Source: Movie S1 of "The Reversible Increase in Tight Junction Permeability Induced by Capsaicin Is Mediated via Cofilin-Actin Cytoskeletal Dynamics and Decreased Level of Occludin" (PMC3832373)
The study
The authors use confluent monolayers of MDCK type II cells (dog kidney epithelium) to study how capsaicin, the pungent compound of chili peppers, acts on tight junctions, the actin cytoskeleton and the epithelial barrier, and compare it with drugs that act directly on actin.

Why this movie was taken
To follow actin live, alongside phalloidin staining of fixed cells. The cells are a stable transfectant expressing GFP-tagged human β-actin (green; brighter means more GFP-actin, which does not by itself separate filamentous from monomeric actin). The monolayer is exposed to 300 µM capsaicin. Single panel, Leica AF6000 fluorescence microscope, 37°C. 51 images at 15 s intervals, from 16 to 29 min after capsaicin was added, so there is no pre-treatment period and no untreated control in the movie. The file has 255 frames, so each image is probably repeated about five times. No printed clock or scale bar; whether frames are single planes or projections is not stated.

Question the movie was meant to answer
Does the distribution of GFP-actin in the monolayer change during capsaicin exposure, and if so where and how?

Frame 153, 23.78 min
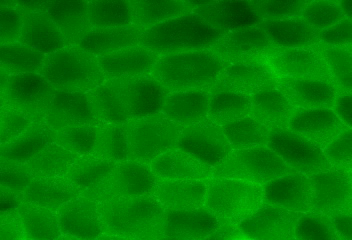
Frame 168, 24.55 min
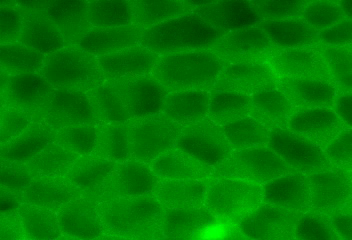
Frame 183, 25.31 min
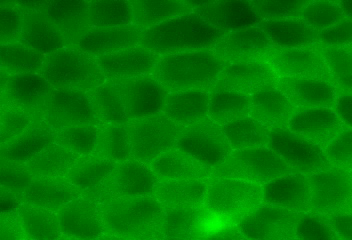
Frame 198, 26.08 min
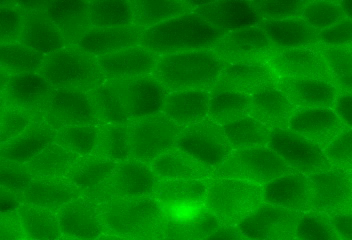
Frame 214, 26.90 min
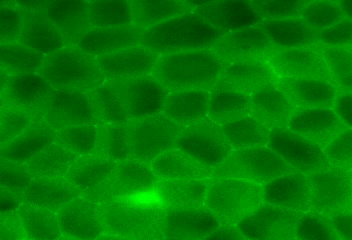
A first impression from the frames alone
Travelling actin-rich body seems to follow cell borders and pause near corners. The body does not cross the sheet at random. It appears near the lower tip of the right bright cell, lingers near the lower end of the short contact, runs along the left bright neighbour's lower border, and stalls at that cell's outer corner. It then steps over the small cell and ends at another corner. Fast stretches lie along borders, and several pauses lie near corners. Free drift in the medium should ignore the cell pattern. Border guidance would fit a small motile cell or fragment moving in clefts between or under the epithelium, or in grooves on its apical surface. This is one track, and borders are dense enough for coincidence.

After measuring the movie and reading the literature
Bright blob's path ignores the cell borders
One bright, blurred body does move across a kidney-cell sheet, but its path lies no closer to cell borders or corners than randomly placed copies of it, so it is most likely a loose cell or fragment passing over the sheet, although its height was never imaged.

What could not be tested comes first: height, identity and cause of motion, because there is no z-stack, no marker, no control movie and only one body.

One bright GFP-actin body enters the MDCK sheet from the bottom edge at about 23.5 min of capsaicin and crosses several cells. It is seen in about 22 distinct images and alternates slow and fast stretches. The first reader proposed that it follows cell borders and rests at corners.

This one track, of 18 positions, does not bear that out. Borders were drawn from images taken before the body arrived, and the track was compared with 5,000 rotated, mirrored and shifted copies. Mean distance to a border is 6.3 px against 6.1; to a corner, 11.3 against 11.5. Fast steps lie, if anything, farther from borders than chance. A test that needs no drawn borders finds less border signal under the path than under 97.6% of copies. The later stall is inside a cell, which the body then crosses through its interior. The test would catch a follower wandering up to 4 px at least 97% of the time, but one wandering 6 px only half the time, so weak steering is not excluded.

In raw frames 210-255 the body looks like a wedge fitted between cells. After subtraction of the sheet's light, most of that goes: a smooth blob remains, and its fine structure moves with it. Not all goes. In frames 240, 245 and 250 its edges sit on borders more than chance (p 0.02, 0.04, 0.052, uncorrected), and a weak border imprint remains. Over all 18 images there is no such effect (p 0.64). Light passing through the sheet, or the body settling between cells, could explain the late fit. The swept area looks the same afterwards. The body's 1.4:1 elongation equals that of the cells around it, so it is probably round in a stretched movie (inference).

The best account, inferred at about 75%, is a loose rounded cell or fragment drifting or rolling over the apical surface with brief sticking. Unguided crawling is the main rival. Extrusion from MDCK monolayers is well known, and in another MDCK clone free capsaicin becomes toxic just above this dose over 3 h, but no extrusion is seen here.

The source paper uses the movie only for junctional actin; the passages and figures opened do not mention or show the body. Junction-guided movement is documented for T cells; this track adds nothing firm to it. Low score.

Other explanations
1. Border-guided motile cell or fragment in clefts or grooves (about 7%). For: raw wedges, edges on borders in 3 late images (p 0.02-0.052, uncorrected), weak imprint, uneven speed. Against: chance-level path, fast steps farther from borders, less border signal under the path than 97.6% of copies, in a test that detects followers with up to 4 px wander; path across a cell interior.
2. Motile cell crawling over or under the sheet without border guidance (about 16%). For: net/path 0.92, start-stop speed; late edge fit would suit a cell under or between others. Against: no front, tail or elongation along travel. About 14 um/min peak and 7 um/min mean, assuming cells 10-12 um wide (no scale bar), is fast for an epithelial cell (established knowledge).
3. Actin wave inside the monolayer (about 1%). Against: compact structure travels with the body across several cells.
4. Pure image artefact (about 1%). Against: about 22 distinct images; saturation reached at most 124 px in sampled frames.

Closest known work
Nearest opened: PMC4337653 (find passages): MDCK and other monolayers extrude cells that lie out of plane above their neighbours. Same: an ordinary source for a loose bright body. Differs: no path of a shed cell in the passages read; no extrusion seen in our field. Left as new: nothing established.
PMC8121105 (opened, find passages): T cells crawl on brain endothelium and cross at tricellular junctions. Same kind of junction-related motion as proposed. Differs: immune cells under flow; our body shows no corner preference.
PMC4429556 (opened, find passages): in MDCK-C7, free capsaicin viability falls from about 90% to 10% between about 300 and 350 uM over 3 h. Same drug and cell family; it makes some cell loss at 300 uM conceivable. Differs: other clone, far longer exposure, no travelling body in the passages read.
PMC11294460 and PMC8167051 (abstracts only): dendritic cells guided to multicellular junctions; neutrophils steering round focal adhesions. Different cells, with active guidance.

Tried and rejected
Centroid and brightest point both tested: neither nearer to borders or corners than chance. Borders cleaned by merging two weak false lines; some faint borders stay uncertain, so a segmentation-free ridge test was added and also gave no border preference. Sideways stretch removed, and local shifts only: same result. Slow steps near corners: no. Body edges on borders: not over all 18 images (p 0.64), but yes or borderline in frames 240-250, kept as evidence against my reading. Body fine structure vs sheet pattern: no consistent sign (-0.56 to 0.37). Sheet displaced: not convincingly (the large shifts in the window holding the body are the body itself). Second body: none; the upper-right glow stays in place. Repeated frames, drift and saturation checked.

